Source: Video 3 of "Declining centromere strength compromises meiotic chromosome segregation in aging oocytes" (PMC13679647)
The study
The authors compare oocytes from young and older female mice, and use TRIM-Away (an injected antibody plus TRIM21, which together target a protein for degradation) to remove the centromeric histone CENP-A from fully grown, prophase-arrested oocytes. They then film the chromosomes during meiosis.

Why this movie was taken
It is the control for the CENP-A TRIM-Away experiment that used the commercial antibody (Ab2). The oocyte, from a young mouse (strain probably CD1, not stated for this movie), received TRIM21 mRNA and control IgG instead of the CENP-A antibody. Microtubules are gray (mClover3-MAP4, the microtubule-binding domain of MAP4); chromosomes are magenta (H2B-mScarlet). Live confocal imaging at 37°C, a z-stack every 6 min; how the stack is displayed is not stated. One panel. The printed clock starts at 0.0 h, at germinal vesicle breakdown (GVBD), and reads 15.9 h in the last usable frame. Scale bar 10 µm.

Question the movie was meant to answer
How do the chromosomes and microtubules behave over time after GVBD in an oocyte given control IgG, for comparison with oocytes given the CENP-A antibody?

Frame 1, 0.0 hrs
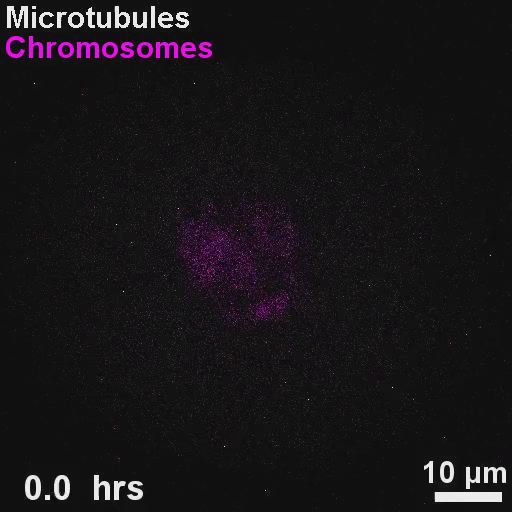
This is a mouse oocyte leaving prophase I arrest, a large cell that must halve its chromosome number with a spindle built without centrioles. From other work, its 20 bivalents (paired homologs held by crossovers and cohesin) condense as Cdk1 rises. Microtubules then grow around them from acentriolar organizing centres and under chromatin-driven RanGTP, and over hours they form a bipolar spindle that moves to the cortex, where half the homologs are expelled in a polar body. Kinetochores grip microtubules and are built on centromeres marked by CENP-A nucleosomes, which are extremely stable in oocytes. The study asks what happens when CENP-A is removed. Here, TRIM21 has only control IgG to bind, so CENP-A should remain and any defect would reflect injection or imaging.

At GVBD the chromatin has not yet been gathered by a spindle: H2B marks uneven patches over a region about 18 µm wide, roughly nucleus-sized and near the cell's middle, with individual bivalents unresolved. MAP4 reporter is a faint haze through the cytoplasm, with no aster or microtubule ball around the chromosomes, so assembly has probably barely begun. The signal is weak enough that sparse microtubules could be missed, and the nuclear envelope is unlabelled, so its breakdown is taken from the clock.

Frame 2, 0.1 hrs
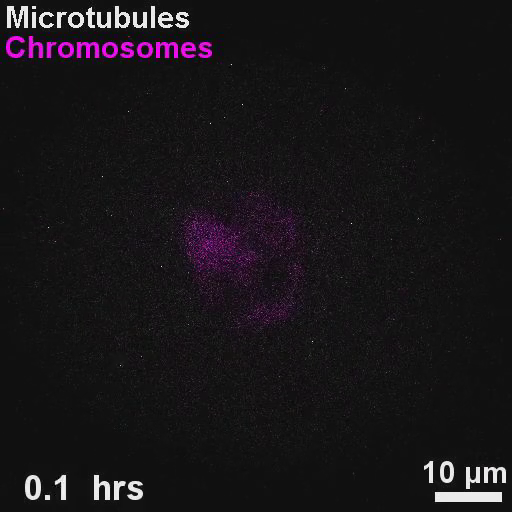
The oocyte's chromatin is shifting within the former nuclear region but has not yet been drawn together, which fits the first minutes after GVBD, before a spindle exists to organise it. H2B still covers about 18 to 20 µm, as at 0.0 h. The largest chromatin mass remains on one side, while the compact patch at the opposite lower edge is now fainter and spread into an arc along the periphery, beside a chromatin-poor gap.

Loss of nuclear confinement and cytoplasmic, probably actin-driven, stirring could move chromosomes this far in six minutes. Rotation or a focus change could produce the same difference, and individual bivalents remain unresolved, so I would not call it directed motion.

MAP4 reporter still shows no aster or microtubule ball around the chromatin. Any microtubules nucleated so far are probably too few to detect or to gather the chromosomes.

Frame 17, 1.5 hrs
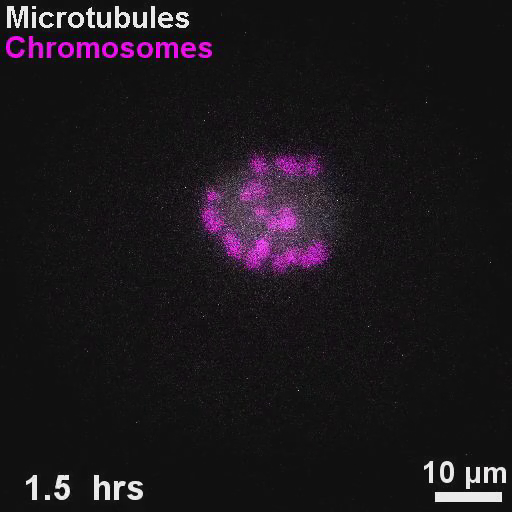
The oocyte has condensed its chromatin into compact chromosome bodies, gathered them, then spread them around a growing microtubule mass, an early step of acentriolar spindle assembly. MAP4 first marks a faint patch beside the chromatin at 0.2 h, clearer by 0.3 to 0.4 h, probably a microtubule organizing centre. H2B then sharpens into thick strands and draws into a cluster about 13 µm wide by 0.7 h.

By 1.0 h MAP4 fills the spaces between separate H2B bodies, and by 1.3 h the chromosomes have moved apart. They now form an incomplete ring about 17 to 19 µm across around the microtubules; those that look internal may lie on the mass's upper or lower surface. In other mouse oocyte work, chromosomes likewise move onto a microtubule ball, and outward push on their arms, perhaps by chromokinesins, could act here before stable kinetochore attachment. Fewer than 20 bodies resolve, so some bivalents overlap or are out of view. No spindle poles are evident yet.

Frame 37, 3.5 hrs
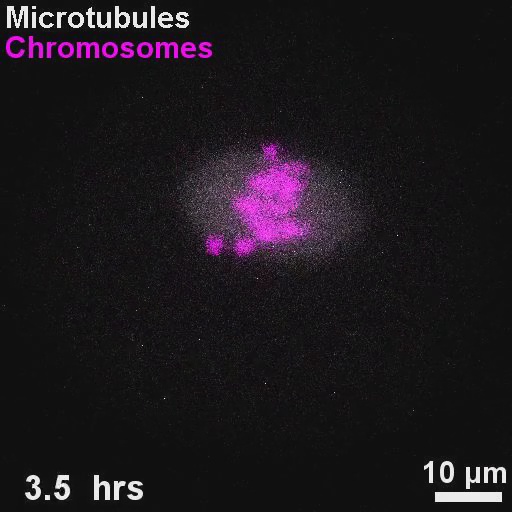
The oocyte has turned its round microtubule mass into an elongated, apparently bipolar spindle and is beginning to congress its bivalents. By 2.2 h the ring has narrowed into a belt of separate H2B bodies across the MAP4-marked mass. The mass then lengthens at right angles to that belt, from roughly 17 µm at 2.2 h to 28 µm by 2.8 h, probably as kinesin-5 slides antiparallel microtubules apart and organizing centres sort to the ends. Its ends stay broad, without focused poles.

Congression is not one-way: chromosomes form a band about 11 µm wide at 2.5 h, scatter along the spindle axis to about 19 µm at 2.8 h, then regroup centrally by 3.5 h. Two bodies remain at the spindle edge toward one pole. In other mouse oocyte work, early attachments are unstable and often corrected, which could explain this, though spindle rotation may exaggerate the spread. These outliers are normal at this stage; attachments themselves are not visible.

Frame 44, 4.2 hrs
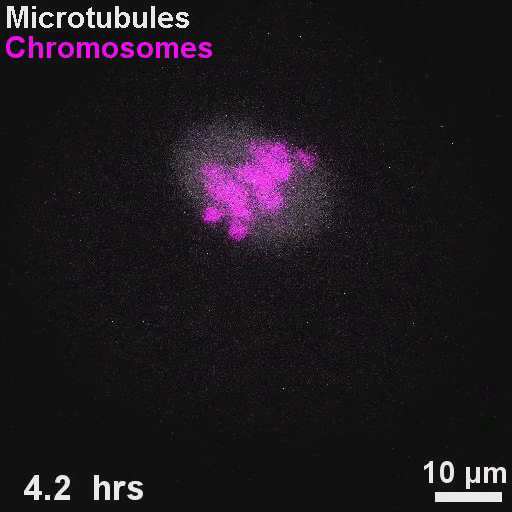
The oocyte is still aligning its bivalents rather than holding them in a metaphase plate. The two outliers join each other and then the edge of the chromosome belt by 3.7 h, so their displacement was reversible, as expected if kinetochores let go and re-engage microtubules or motors carry the chromosomes toward the equator. Other H2B bodies still wander: one stands out toward the upper pole at 4.0 h, is drawn in at 4.1 h, and chromatin projects there again at 4.2 h. The belt therefore stays ragged, about 12 µm deep along the spindle axis. This probably reflects continued attachment correction before bivalents are stably bioriented, though attachments are not visible.

The MAP4-marked spindle has stopped lengthening and becomes slightly shorter, from about 27 to 25–26 µm, with broad ends. Fast elongation is therefore over, although a small tilt could account for the loss. The spindle turns by roughly 20°, the belt turning with it, so the two behave as one mechanically coupled body. Its centre shifts about 4 µm, but the cell outline, faintly visible in the cytoplasmic haze, shifts by 1–2 µm the same way, so cortical migration has barely begun.

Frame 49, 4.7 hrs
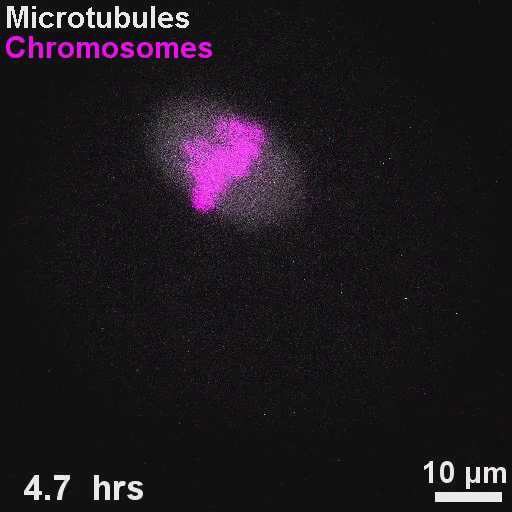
The oocyte is packing its bivalents into a tighter equatorial belt, its closest approach yet to a metaphase plate, but alignment is not yet stable. The outlying H2B bodies are drawn in from about 4.3 h. By 4.6 h the chromosomes form one bar across the spindle, only about 8 µm deep along its axis. At 4.7 h a chromatin prong again extends toward the upper pole, deepening the belt to about 10 µm. More bivalents are probably balanced between opposite poles while a few attachments are still being corrected, although a tilting plate could also expose the prong.

The MAP4-marked spindle stays near 25 µm long with broad ends, so the belt tightens without further elongation. Spindle and chromosomes together shift about 5 µm over 30 min, upper pole leading, while the cell outline seen in the haze moves less than 1 µm. The spindle has thus travelled through the cytoplasm, to about 10 µm from the cell's centre. This is migration rather than cell drift, and in other mouse oocytes actin moves the spindle pole-first to the cortex (PMC6168559).

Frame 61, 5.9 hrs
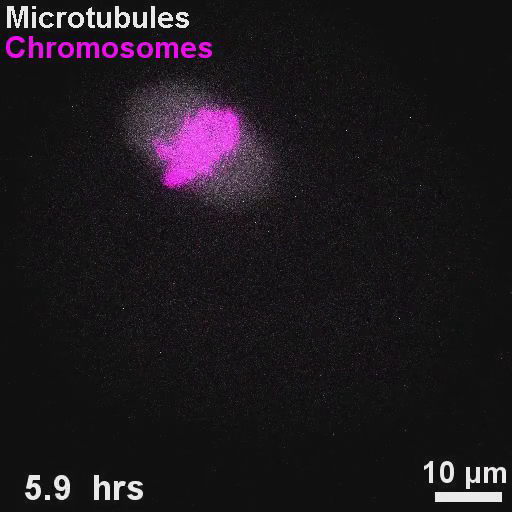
The oocyte is still in late prometaphase: its bivalents repeatedly approach alignment, loosen and regroup, and homologs have not separated. The prong seen at 4.7 h is mostly absorbed by 4.9 h, but other chromatin projections appear, toward the upper pole at 5.3 h and the lower pole at 5.5 h. At 5.7 h H2B-marked bodies splay out on both sides of the equator, to a depth of about 11–12 µm, then draw into an 8–9 µm bar with one remaining prong by 5.9 h. Continued release and re-engagement of kinetochores probably explains these excursions, although plate tilt could account for much of the rapid loosening and tightening.

The spindle keeps its length of about 25 µm and its broad ends. Compared with 3.5 h it is a little shorter and narrower and its MAP4 signal a little denser, so its microtubules have probably compacted; tilt alone would not narrow it. It and the chromosomes move about 5 µm further, again upper pole leading, but more slowly than before. The cell outline in the haze stays still to within about 1 µm while the spindle reaches about 13 µm from its centre, so this is migration toward the cortex, not cell drift. Its actin dependence is inferred from other oocytes.

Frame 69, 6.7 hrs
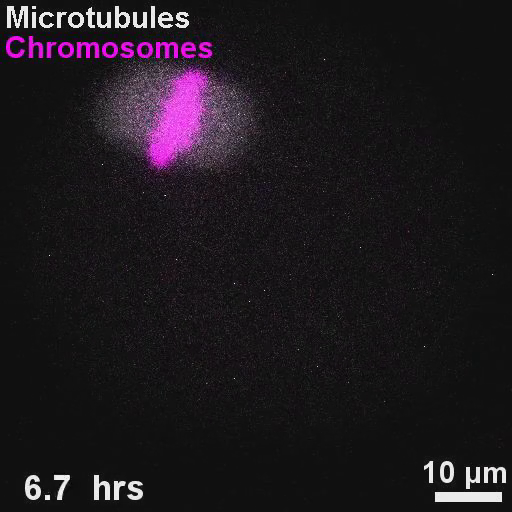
The oocyte has now brought its bivalents into the cleanest metaphase I-like plate so far. The prong facing the upper pole persists until 6.2 h and is absorbed by 6.3 h; small projections toward the other pole then disappear by 6.6 h. At 6.7 h the H2B-marked bar is about 6–7 µm deep with no outliers, and it still spans roughly 15 µm across the spindle. In other mouse oocytes, kinetochore–microtubule attachments stabilise gradually over these hours as Cdk1 activity rises. More bivalents are probably now bioriented, though a more edge-on view could also thin the plate, and one compact frame does not show it is stable. Homologs remain together.

The spindle has moved from about 13 to 19 µm from the centre of a cell about 32 µm in radius, whose outline stays still in the haze. It has therefore truly approached the cortex, since neither cell drift nor rotation about the centre would carry it outward. Mostly after 6.3 h, the MAP4-marked spindle and plate also turn together by about 20–25°. The spindle axis, which had pointed within about 30° of straight outward, is now nearly halfway to lying along the cortex, so its final approach is oblique rather than strictly pole-first.

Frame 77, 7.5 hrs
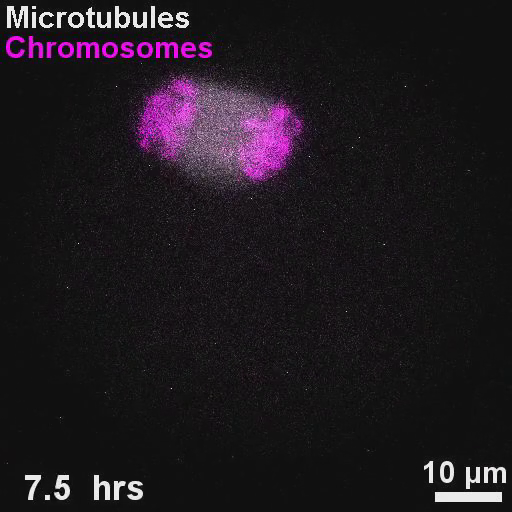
The oocyte has entered anaphase I, separating its homologs into two sets. From other mouse oocyte work, satisfying the spindle checkpoint lets APC/C destroy securin and cyclin B1, and separase then cuts arm cohesin while shugoshin-PP2A protects centromeric cohesin, so sister chromatids travel together.

The chromosome band deepens to about 10 µm from 7.0 to 7.2 h while the MAP4-marked spindle looks shorter, roughly 22 µm; spindle tilt probably explains both, though it could hide early separation. By 7.4 h two H2B masses are clearly apart, their centres about 10 µm from each other, and by 7.5 h about 15 µm. Chromosomes reach the spindle ends with little MAP4 beyond them and little extra spindle length over 6.7 h, suggesting mainly anaphase A so far, probably kinetochore-fibre shortening. Dense microtubules remain between the sets, without obvious chromatin left midway.

The spindle now lies closer to parallel than perpendicular to the nearby cell edge seen in the haze, so it did not arrive pole-on. No polar body is visible yet.

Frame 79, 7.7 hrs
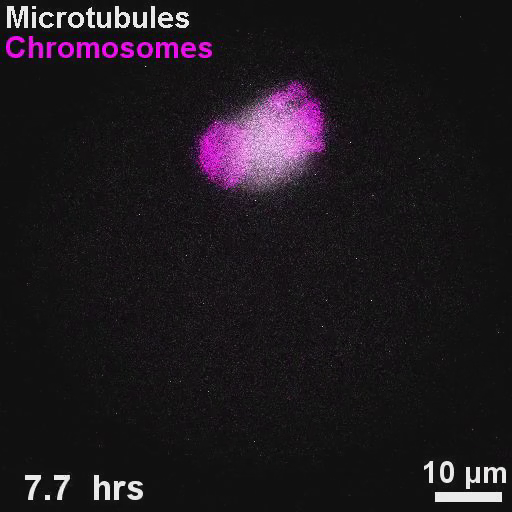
The oocyte is reorienting its anaphase I spindle near the cortex, which would let it expel one homolog set and keep the other. From 7.5 to 7.6 h the two H2B-marked sets sit about 15 µm apart while the spindle turns slightly. By 7.7 h it has turned about 40° in total, mostly in the last 6 min, swinging one set outward and the other inward. In mouse meiosis II, a cortex-parallel anaphase spindle rotates because the cleavage furrow pulls inward while the polarised cortex attracts one chromosome set (PMC8448345); something similar could act here in meiosis I. The egg rolling in the image plane does not explain it: the spindle's midpoint slides one way round the cell while its axis turns the other way.

The sets then appear only about 11–12 µm apart and overlap the microtubules more. Tilt toward or away from the viewer probably explains this better than chromosomes re-approaching.

MAP4 brightens between the sets, consistent with antiparallel microtubules bundling into a central spindle, although tilt would also stack more microtubules along the view. No furrow or polar body is evident yet.

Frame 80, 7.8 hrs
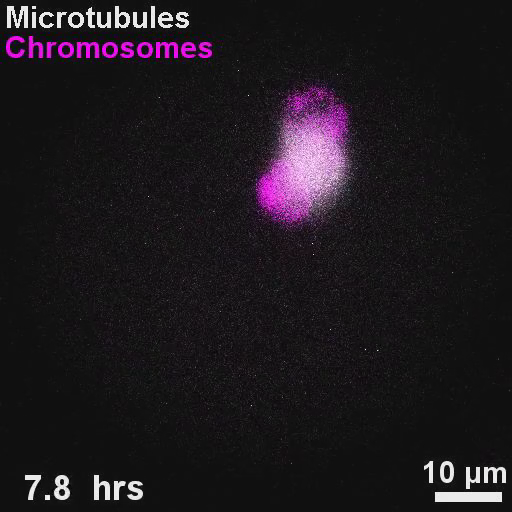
The oocyte has swung its anaphase spindle from lying along the cortex to pointing nearly straight at it, so one homolog set now faces outward and the other the cell interior. The axis joining the two H2B-marked sets turns a further 40° or so in about 6 min. The inner set travels roughly 11 µm while the outer moves only about 3–4 µm, so the spindle pivots near its outer end. Such a pivot fits cortical actomyosin holding or drawing in one chromosome set while the other is released. Turning of the whole egg in the image plane cannot account for it, since that would carry the outer set, about 20 µm from the cell's centre, some 13 µm.

The sets remain about 11 µm apart, so separation has not visibly advanced; remaining tilt may hide some of it. The outer set spreads into a fainter, open arc, probably chromosomes around a broad spindle end, while the inner set stays compact. MAP4 concentrates further between them, strengthening the case for a central spindle, which helps position the cytokinetic ring. No furrow or polar body is evident yet.

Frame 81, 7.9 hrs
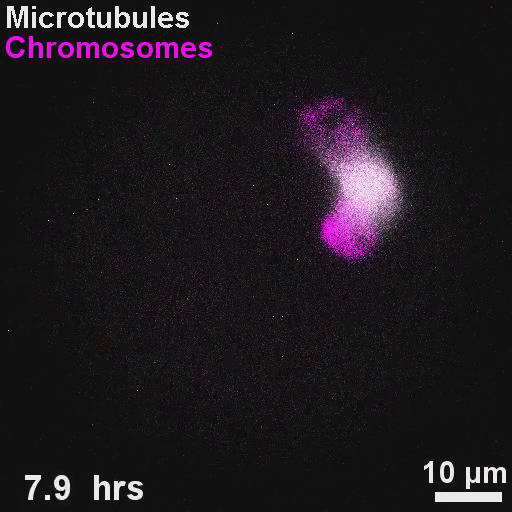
The oocyte is compacting its central spindle between the two homolog sets, the stage at which cytokinesis would begin to pinch off a polar body. MAP4 draws into a dense mass with a narrower neck toward the outer set. This fits antiparallel microtubules bundling and possibly being squeezed by an actomyosin ring; in other mouse oocytes, spindles not perpendicular to the cortex furrow about 10 min earlier than perpendicular ones (PMC6168559). The membrane is unlabelled, so ingression cannot be confirmed.

The H2B-marked sets regain a spacing of about 15–16 µm, as at 7.5 h, so reduced tilt explains this as well as renewed spindle elongation. The central spindle now lies about 4 µm to one side of the line joining them, making the apparatus look bent; uneven cortical forces or a bend seen in projection could do this. The inner set again travels about 11 µm and the outer about 2–3 µm.

The axis turns another 35° or so and now lies oblique to the cell edge in projection, so the near-perpendicular orientation at 7.8 h was not stable. The outer set's hollow arc has lost about half of its summed H2B signal since 7.6 h while the inner set's is unchanged. Chromosomes moving partly out of the imaged depth is the likeliest reason, rather than their loss.

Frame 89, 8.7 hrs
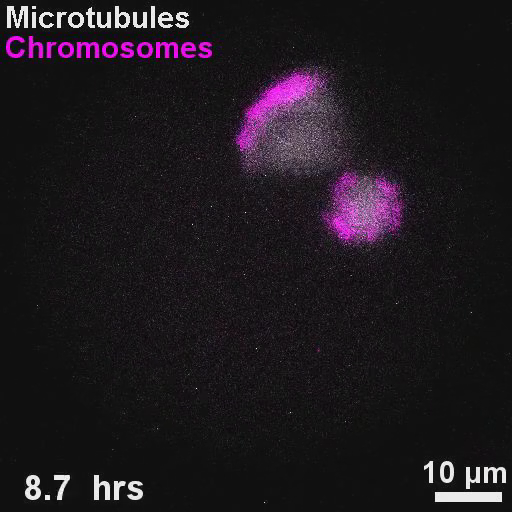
The oocyte is completing the meiosis I division: it divides its central spindle between the two homolog sets and probably partitions one into a polar body. The axis turns a further 30–35° before the fast swinging ends by 8.2 h. The sets meanwhile move farther apart than at any earlier time, to about 18–20 µm by 8.5 h, so the spindle probably elongates late in anaphase, though less tilt would add to this. MAP4 now forms a fan from the outer set to a bright focus beside the inner set, fitting a contractile ring squeezing microtubules into a midbody-like bundle. The narrowing thus settles next to the inner set, not toward the outer set as the 7.9 h neck suggested. Between 8.5 and 8.6 h that focus disappears, and by 8.7 h a MAP4-poor gap separates two microtubule masses. This does not prove abscission, since the membrane is unlabelled.

The outer set regains most of its H2B signal, arguing against chromosome loss, and spreads into a 15 µm cap over a microtubule dome, probably in the polar body. In projection both sets lie inside the cell's outline, so the polar body probably overlaps the egg along the line of sight. The inner set opens around a microtubule ball, probably early metaphase II spindle assembly, which follows without interphase in other mouse oocytes.

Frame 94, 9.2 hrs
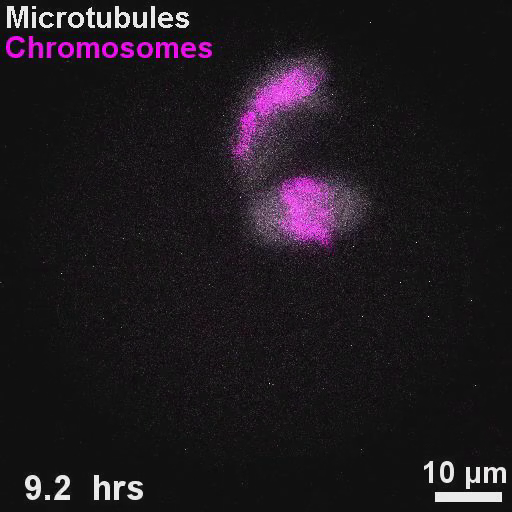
The oocyte is now building a bipolar metaphase II spindle around the inner set, which supports the earlier reading that the MAP4 ball was its start. Until 9.0 h H2B-marked chromosomes, each probably a pair of sister chromatids, surround and increasingly cover a round mass about 11 µm across. By 9.1 h microtubules extend past them on two sides. By 9.2 h they form a band about 7 µm deep across a spindle roughly 19 µm long, shorter than the 28 µm meiosis I spindle. Sliding microtubules probably lengthen it, but twelve minutes is quick, and a spindle first seen end-on and then turning sideways could explain much of the change. The band is still ragged, and the spindle shifts about 9 µm.

The outer set keeps its cap while its MAP4 dome thins to a faint strip, leaving a MAP4-poor hollow. Its leftover anaphase microtubules are probably disassembling, though some may have left the imaged depth. Polar body closure remains unproven.

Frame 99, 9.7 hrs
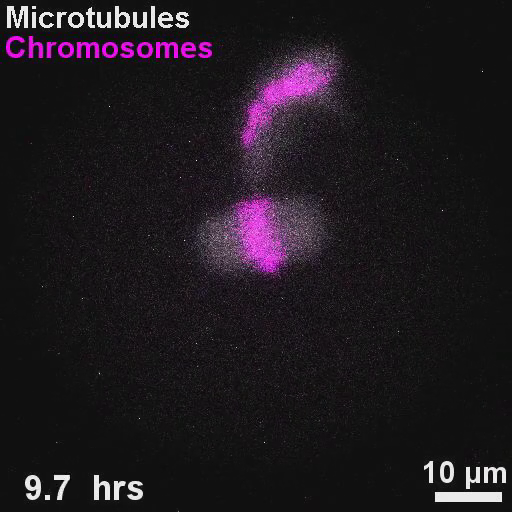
The oocyte is aligning its retained chromosomes into a metaphase II-like plate, about half an hour after the bipolar spindle became evident. The H2B-marked band narrows from about 7 µm to 5 µm by 9.4 h, broadens with a prong toward one pole at 9.6 h, then tightens again by 9.7 h. Some sister pairs are probably still correcting their attachments, though plate tilt could also cause the brief widening. The MAP4-marked spindle stays near 19–20 µm with broad ends, so most elongation was over by 9.2 h.

Spindle and plate travel together by roughly 8 µm almost straight along the spindle axis, one pole leading, while the outer set moves only about 2 µm and the cell outline hardly shifts. The spindle now lies within about 4 µm of the cell's centre in projection. It may be gliding under the upper or lower surface or crossing the interior. Mouse eggs usually keep this spindle cortical and parallel to the surface, but this view cannot test that here.

The outer set remains a condensed cap without a bipolar spindle. A faint MAP4 strip persists between it and the inner spindle, perhaps residual midzone microtubules, so abscission remains unproven.

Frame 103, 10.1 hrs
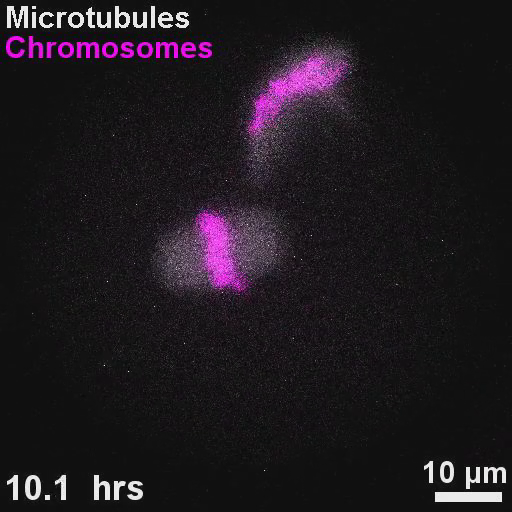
The oocyte is holding its retained chromosomes in a metaphase II-like plate and tightening it, as expected while sister kinetochores become bioriented. The H2B-marked band thins from about 5 to 4 µm along the spindle axis, and only its edges still flare briefly. The MAP4-marked spindle stays near 20 µm with broad ends, and no sister separation is visible. In other mouse eggs, Emi2 keeps APC/C inhibited at this stage until fertilisation; this movie has not yet run long enough to show an arrest.

Spindle and plate move together about 6 µm, again almost entirely along the spindle axis with the same pole leading, while the outer set moves only about 2 µm. The plate is now some 27 µm from the outer set, up from 17 µm at 9.2 h. The faint MAP4 strip, which reached the spindle at 9.7 h, now ends several micrometres short of it. The last midzone microtubules have probably disassembled or detached, or the strip lies inside the polar body. Either favours the two sets being separate, but the unlabelled membrane leaves abscission unproven. The outer set stays a condensed cap without a bipolar spindle.

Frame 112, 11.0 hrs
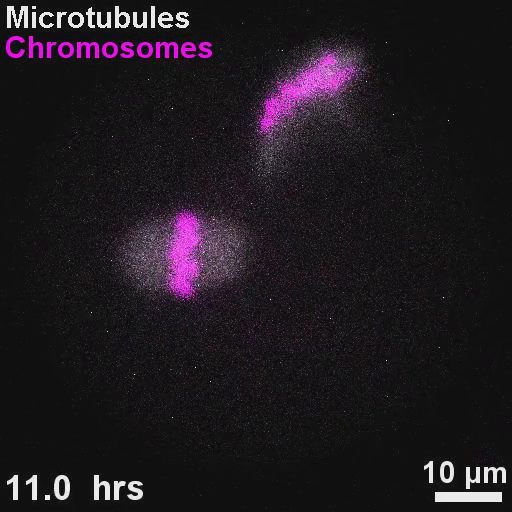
The oocyte is holding a stable metaphase II-like state, which fits a cell whose sister kinetochores are bioriented while APC/C stays restrained. The small chromatin flare left at one plate edge at 10.1 h is absorbed by about 10.4 h. The H2B-marked plate then stays about 4 µm deep without outliers or sister separation. It has lasted more than an hour since 9.7 h, longer than the compact meiosis I plate before anaphase, making an Emi2-type arrest more likely but not yet proven.

The MAP4-marked spindle stays near 20 µm, so microtubule growth and loss are probably balanced. Plate and spindle rock together, with a net turn of about 15–20°, and continue about 5 µm along the spindle axis away from the outer set, more slowly than before.

The gap between the spindle and the residual MAP4 strip widens by a few micrometres while the strip stays with the outer set, further suggesting that the two are uncoupled. Abscission remains unproven.

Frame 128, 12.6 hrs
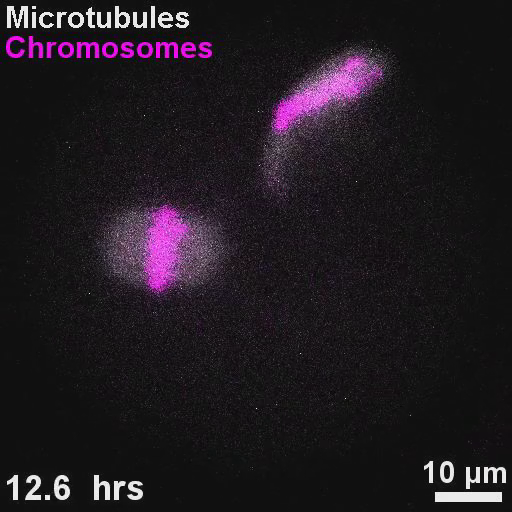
The oocyte is maintaining its metaphase II-like state, now for nearly three hours since 9.7 h, which makes Emi2-type restraint of APC/C more likely. The H2B-marked plate stays about 4–5 µm deep without sister separation, and the MAP4-marked spindle remains close to 20 µm long, so microtubule turnover is probably still balanced. Plate and spindle tilt together by about 15° by 12.1 h, then partly rock back, while drifting only about 3 µm. A small chromatin bulge at one plate edge at 12.6 h could be a chromosome shifting slightly or the plate tilting; it is too brief to call misalignment.

The outer set stays condensed without a bipolar spindle, but MAP4 becomes more evident along its chromatin, perhaps from local microtubule growth or a depth change. Its curved MAP4 strip persists and looks about 3 µm longer, so my expectation of steady disassembly at 9.2 h is weakened; stable microtubules probably remain, perhaps along the polar body's edge. From about 12.5 h a faint H2B patch appears toward the strip's free end, where none stood out before, perhaps chromatin drifting along the strip or entering the imaged depth. A gap still separates the strip from the spindle; abscission remains unproven.

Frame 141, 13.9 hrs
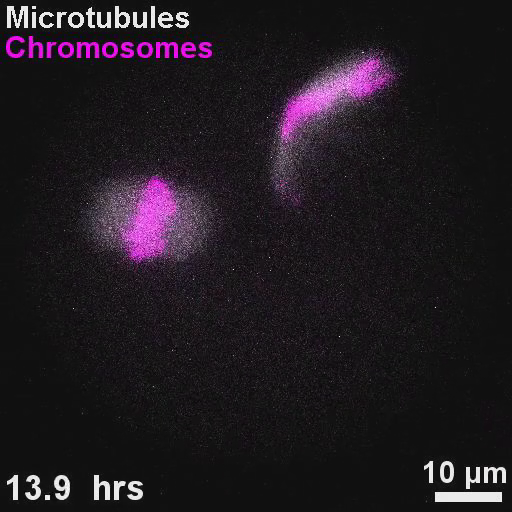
The oocyte is keeping its metaphase II-like state, now for about 4.2 h, which further favours Emi2-type restraint of APC/C over a slow approach to anaphase. The MAP4-marked spindle stays near 19–20 µm long and sister chromatids show no separation. The bulge at 12.6 h is absorbed by 13.0 h, but the H2B-marked plate then alternates between about 4 and 5.5 µm deep, with stepped edges at 13.3 and 13.9 h. Small tilts or chromosome oscillations around stable attachments probably explain this, since the widening reverses and no chromosome leaves the plate.

Plate and spindle turn together by about 10° and drift roughly 5 µm, obliquely to the spindle axis, while the outer set moves only 1–2 µm, so they still behave as mechanically separate units.

The outer set remains a condensed cap with microtubules along it. The H2B patch at the free end of its MAP4 strip persists and strengthens to about twice the level of the adjoining strip, with MAP4 fading out there, so it is real chromatin signal rather than noise. It could be a displaced chromosome of the polar body set, or chromatin partly outside the imaged depth. Abscission remains unproven.

